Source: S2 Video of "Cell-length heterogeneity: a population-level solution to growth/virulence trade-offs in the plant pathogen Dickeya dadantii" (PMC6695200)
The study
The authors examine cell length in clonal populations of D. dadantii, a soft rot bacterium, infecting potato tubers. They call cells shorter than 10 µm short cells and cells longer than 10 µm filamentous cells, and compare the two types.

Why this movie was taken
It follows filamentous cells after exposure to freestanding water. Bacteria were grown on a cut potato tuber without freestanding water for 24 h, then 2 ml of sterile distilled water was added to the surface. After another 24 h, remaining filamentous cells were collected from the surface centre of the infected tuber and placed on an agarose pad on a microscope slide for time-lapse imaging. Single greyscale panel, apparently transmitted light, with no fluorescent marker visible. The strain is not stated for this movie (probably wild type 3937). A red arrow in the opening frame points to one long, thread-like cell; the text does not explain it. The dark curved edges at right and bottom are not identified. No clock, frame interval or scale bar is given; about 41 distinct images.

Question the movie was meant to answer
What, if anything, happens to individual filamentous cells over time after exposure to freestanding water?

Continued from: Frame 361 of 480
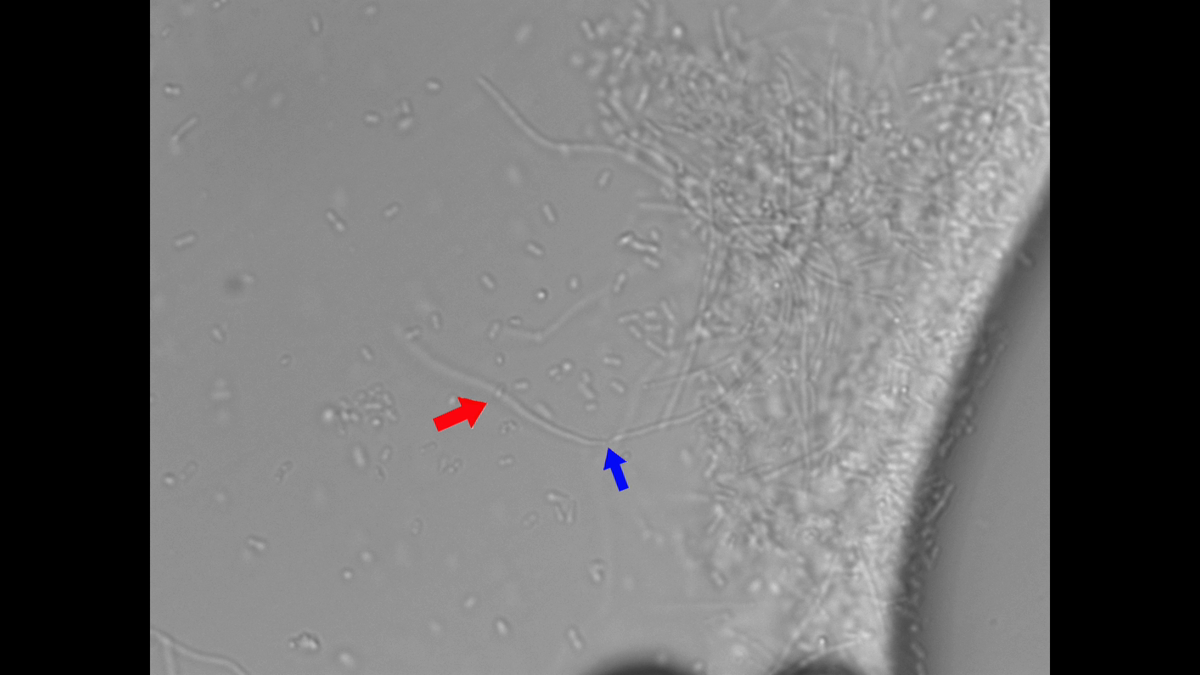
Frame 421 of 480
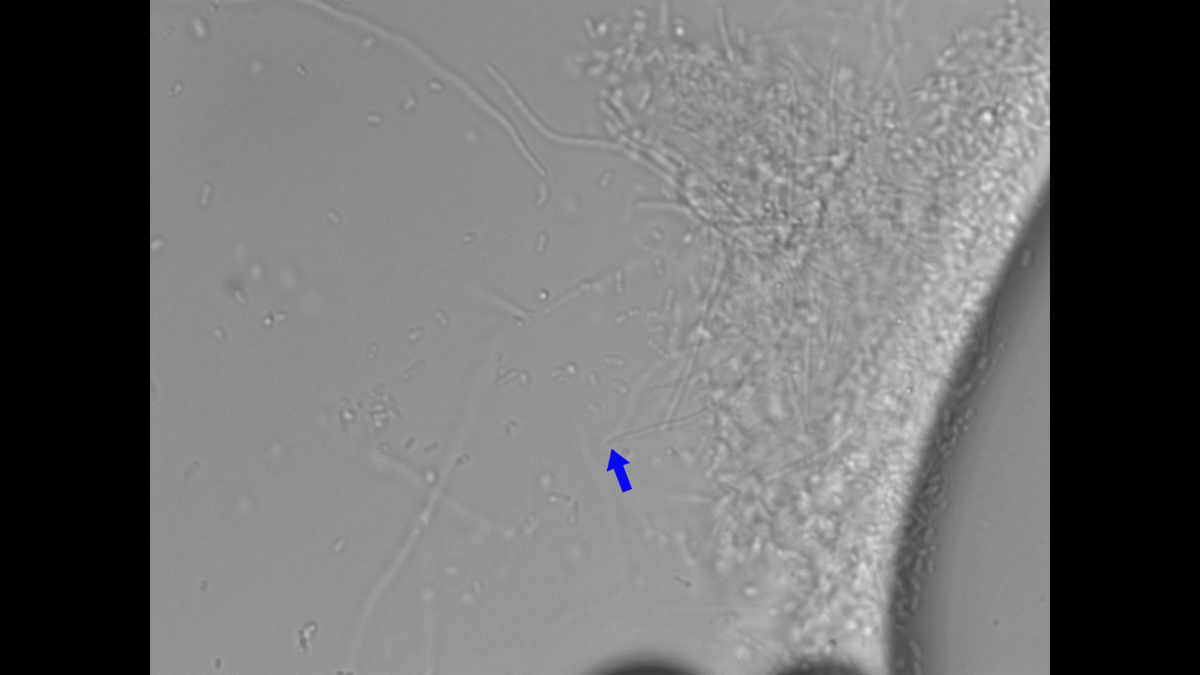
The second arrowed filament has now separated into two at the hinge, completing the sequence the first filament followed. Its outer part left in the first new image after the pivot, while the rooted part kept its course and now ends at the arrow, with that end still in place in the current frame. Parting exactly where the cell had pivoted suggests that a septum was already closed and that the last shared wall was cut by hydrolases, pulled apart by moving fluid, or both. The rooted part shows no collapse or fading typical of lysis, although clean mechanical breakage remains possible. What looks like a short rod lay across the new end just after the parting and has since gone; it could be a passing cell or a small product of the break, and the images cannot tell which.

The larger products are still long: the exposed rooted part spans about six rods, and the outer part was longer. Several loose filaments crossed the area, but none fits the released part: those crossing in focus are longer than it was, and a faint one near the rod cluster is shorter. One of the long newcomers carries a bent end piece about two rods long, possibly a short daughter of its own still attached, or just a neighbouring rod. The rod clusters still show no clear growth.

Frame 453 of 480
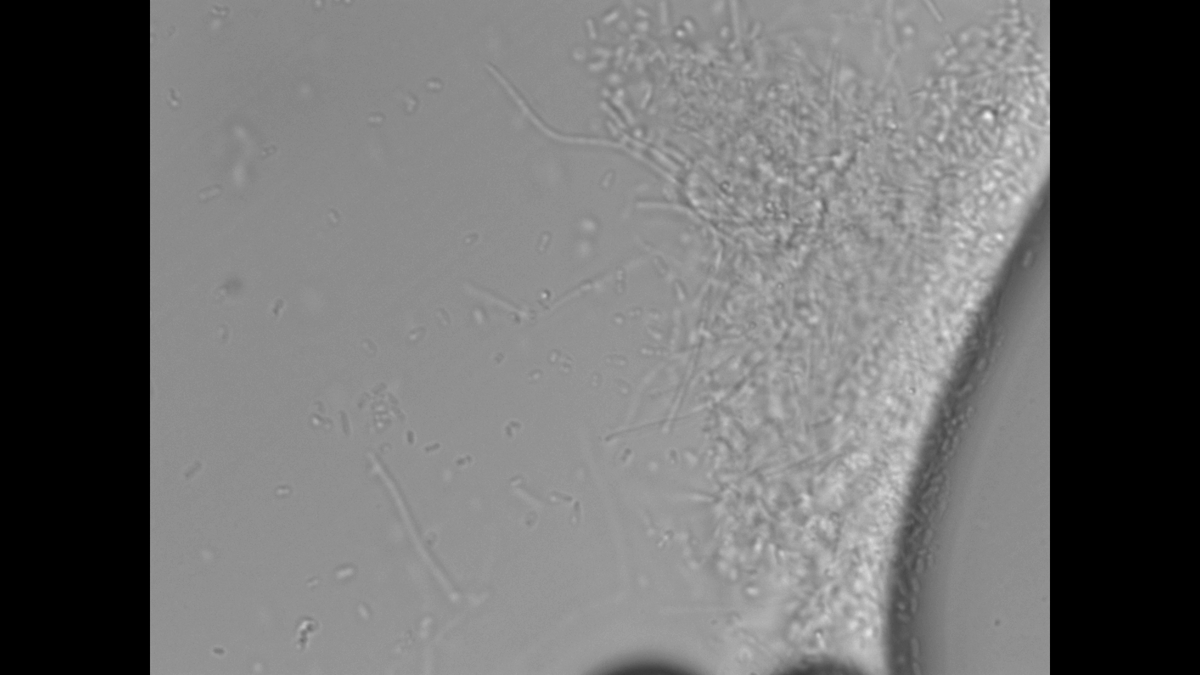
The rooted daughter of the second filament persists as a separate, intact cell, which supports completed division over rupture. It keeps its course, its exposed length of about six rods and its blunt free end, and its outline is sharp and dark. A torn envelope would be expected to lose turgor and contrast, though a clean break that resealed is not ruled out. The short rod lying just below that end is not a newborn, since a rod lay in the same place before the filament parted.

The loose filaments near it have left, including the newcomer with the bent end piece, so whether that piece was a daughter of that cell stays unresolved. Below the rod cluster, a filament about ten to eleven rods long is now in focus. It is probably the faint one there before, pivoted around its end nearest the cluster, since that end and its length match. It is too short to be the whole released outer part unless that divided again, which is not shown. The rods show no clear growth.

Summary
*Dickeya dadantii* filaments form when rod cells keep elongating while septation is held back. To divide, they must close a septum and then cut the last shared wall. The movie has no clock and holds only 16 distinct images, each for 30 frames, so times are frame numbers. At frame 1, several smooth filaments reach out of a dense mass of cells, with short rods nearby. Through frame 91, the filaments bend and drift, but none visibly divides. In the images at 121 and 151, the first arrowed filament bends at a kink just outside the mass, where a pale break crosses it. It is still joined there at 181 and 211, with the break in the same place. By 241 its outer part has gone, leaving a blunt rooted part that ends at that site. The second arrowed filament is continuous at 301, shows a fine break at one bend at 331, pivots sharply there at 361, and has parted there by 391. At the end, both rooted parts persist without visible lysis, so division followed by wall separation is the likeliest reading. The rooted and outer parts remain several rod lengths or longer. The short-rod clusters show no clear growth, and other filaments come and go, more likely by drifting than swimming: in the companion recording of cells suspended in water, filaments mostly stay put while many short rods move.

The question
The movie answers partly. Two filaments each became two cells, probably by resumed or completed division: the first between frames 211 and 241, the second between 361 and 391, each at a site where a break was visible beforehand. The intact rooted parts argue against lysis, but no septum is resolved directly and mechanical breakage is not excluded. The movie does not show filaments becoming short cells, because the main products stay long and the released parts cannot be tracked. Another filament at the upper edge of the mass stays joined throughout, so the response is not uniform. Without a dry control, the movie cannot show that freestanding water caused division.

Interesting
First, each filament carried a narrow break at one point while still joined, and later parted exactly there. Septum closure may precede wall cleavage, leaving daughters joined by a bridge that amidases, flow or both then break. In *Escherichia coli*, cells that cannot activate these amidases remain as unseparated chains (PMC5533458). I am moderately confident. Membrane and cell-wall dyes, amidase mutants and controlled flow in a microfluidic chamber would test this.

Second, each filament parted at one place fairly near the mass, leaving long products; the rooted lengths are partly hidden, so the site cannot be placed relative to midcell. When *E. coli* filaments starved of FtsZ recover it, all their potential division sites become active and normal-length cells result (PMC5061873). These filaments may use few sites at a time, or later cuts may fall outside the movie. That the main products were long is fairly certain; the cause is a guess. FtsZ or ZapA fusions with a DNA stain, followed in trapped cells, would show where rings form and whether each product inherits chromosomes.

Third, the first filament's outer part had the same length at frames 61 and 151, before it parted, and neighbouring rods showed no clear growth. Separation may complete septa begun earlier, during the water exposure, without new elongation. Confidence is low, because real time is unknown and focus shifts. Timed imaging with fluorescent D-amino acid pulses would distinguish old septa from new wall synthesis.

